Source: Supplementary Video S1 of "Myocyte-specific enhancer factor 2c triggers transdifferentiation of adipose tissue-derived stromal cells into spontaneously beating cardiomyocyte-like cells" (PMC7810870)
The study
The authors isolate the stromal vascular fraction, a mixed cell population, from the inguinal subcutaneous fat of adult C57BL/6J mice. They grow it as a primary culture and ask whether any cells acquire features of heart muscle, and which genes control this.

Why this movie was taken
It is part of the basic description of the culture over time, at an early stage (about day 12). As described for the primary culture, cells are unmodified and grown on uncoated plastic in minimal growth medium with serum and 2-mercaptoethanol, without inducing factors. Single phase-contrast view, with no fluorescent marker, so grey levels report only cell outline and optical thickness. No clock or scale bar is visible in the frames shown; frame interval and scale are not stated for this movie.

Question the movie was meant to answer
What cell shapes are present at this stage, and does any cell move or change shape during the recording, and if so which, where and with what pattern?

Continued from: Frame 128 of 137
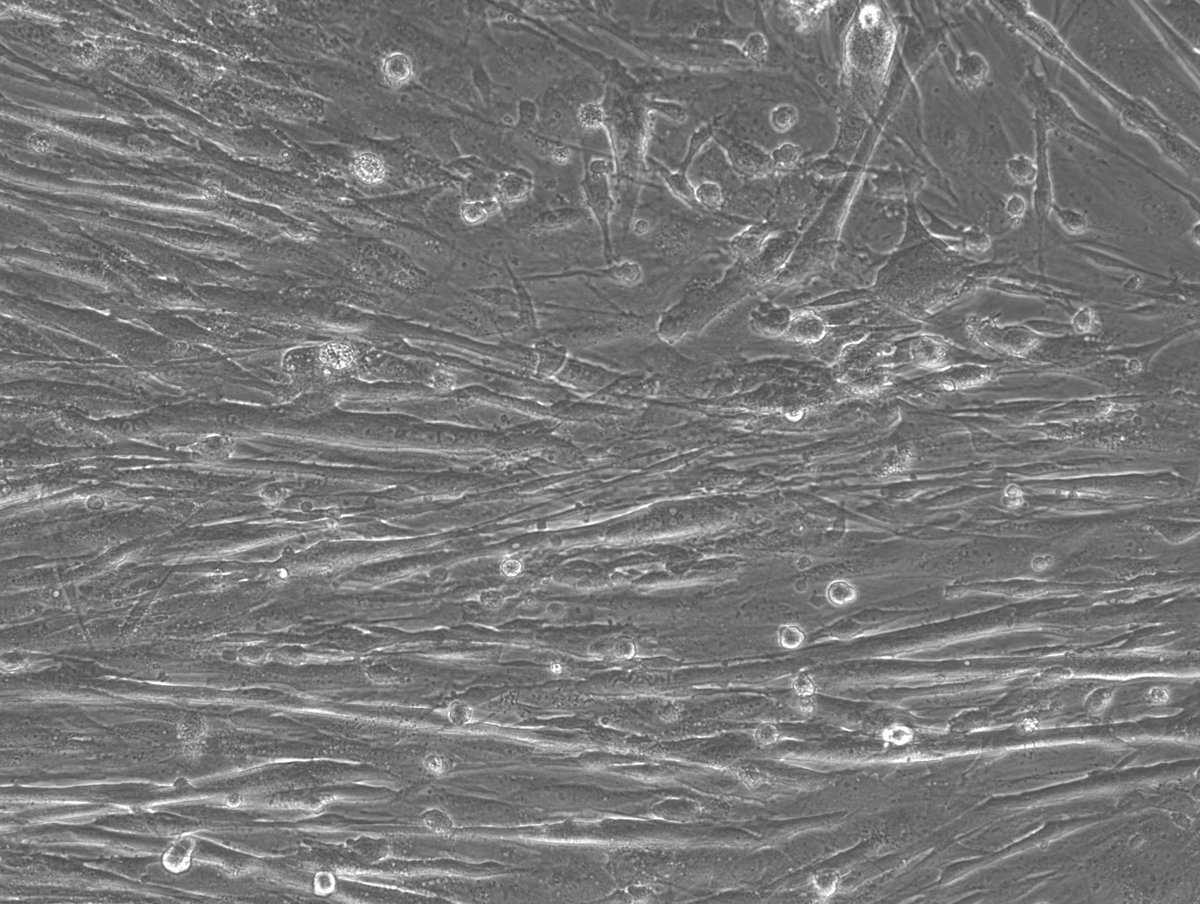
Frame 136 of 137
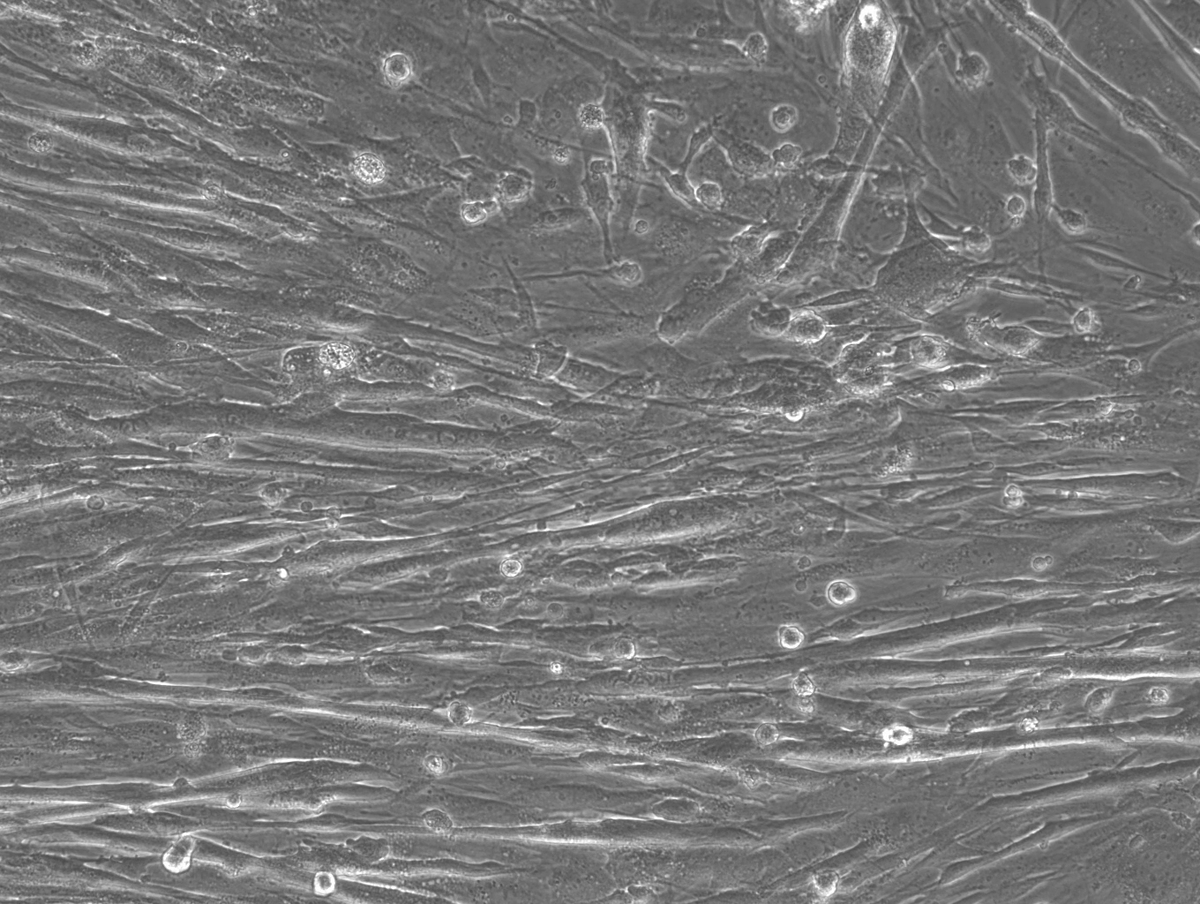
The middle bundle is still active as the recording ends: it draws short twice in quick succession within the last few frames. That is faster than its usual beat of five to six frames. Either its trigger sped up or the final frames are unevenly spaced, and the movie carries no clock to decide. The movement remains in the same bundle, with its ends converging on the broad spindle, so contractility lasts through the whole recording.

The bundle beside the small granular cell remains at rest, with its granules, beaded border and knot in place. The two thin structures crossing the upper spindles keep their spacing, the blunt-ended broad cell holds its edge, and no cell crawls, spreads or divides.

For the movie's question, the contracting cells here are elongated spindles within bundles, one rhythmic and one that contracted once, beside many still neighbours of similar outline. Movement proves contraction but not cardiac identity; skeletal-like or smooth-muscle-like cells could also do this. Calcium recording and sarcomere markers would be needed, and judging migration would need a known timescale.

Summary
By about day 12, the stromal vascular culture has formed a crowded layer of aligned spindle cells, with a looser patch of broad, process-bearing and rounded cells. Most cells stay still, but the culture is not at rest. A long bundle in the middle of the sheet, centred on a broad spindle with slender ends, beats throughout: about 26 shortenings in 137 frames, one every five to six frames for most of the movie. At each beat both ends draw toward the broad spindle, shortening it by roughly half a percent, and a rounded cell riding on it rocks.

The bundle beside the small granular cell contracts once and much more strongly. It is still until frame 88, moves sharply in frames 89–90, peaks at 91, stays near its peak until 93 and has recovered more than three-quarters by 97, with a slow tail afterwards. Its beaded border is drawn smooth and then returns to its original pattern. The granular cell is carried passively, and spindles lower in the sheet move with it.

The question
The movie answers it for shape and movement. The cells are long aligned spindles, broad flat cells with thin processes, and rounded cells, some granule-filled. The clear movement belongs to elongated spindle bundles: one rhythmic and small, one single and large. The rhythmic bundle goes on beating through the large contraction, so the two do not share a trigger beat for beat. A slender spindle at the far lower corner and a compact cell in the rounded cluster make fainter, intermittent movements, and a bundle along the lower margin slowly draws in and slackens. No cell visibly crawls or divides. Rate in beats per minute and true speed cannot be given because the time scale is unknown, and the last beats look faster either because the rhythm changed or because frames are unevenly spaced. Contraction does not establish cardiac identity.

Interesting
The active bundles look much like their quiet neighbours. Contractile ability may therefore arise in a few cells before a distinctive shape does. I am fairly sure of the movement, unsure of the identity: in other mouse adipose cultures, contractile clusters mixed cardiac and skeletal muscle phenotypes [PMC4206990]. Staining the same cells for cardiac troponin T and α-actinin, with skeletal and smooth muscle markers, would separate these. Removing extracellular calcium would add a test, since it stopped beating in those adipose-derived cells, whereas skeletal muscle can still contract without it when electrically stimulated [PMC4206990].

Neighbouring bundles contract on different schedules although the cells lie closely packed. In rat stromal vascular cultures, beating began independently in individual cells and became concurrent only later [PMC5290532], so this field may be at that early stage. I am moderately sure; dye transfer, connexin 43 staining and simultaneous calcium imaging would test it.

The large contraction moves neighbours and then lets borders and granules return to nearly the same pattern. That suggests an elastic layer recoiling after a contraction rather than slow remodelling. I am fairly sure of the reversal, unsure whether the neighbours were dragged or also fired; calcium imaging would tell, and traction-force imaging would show where the force is made.

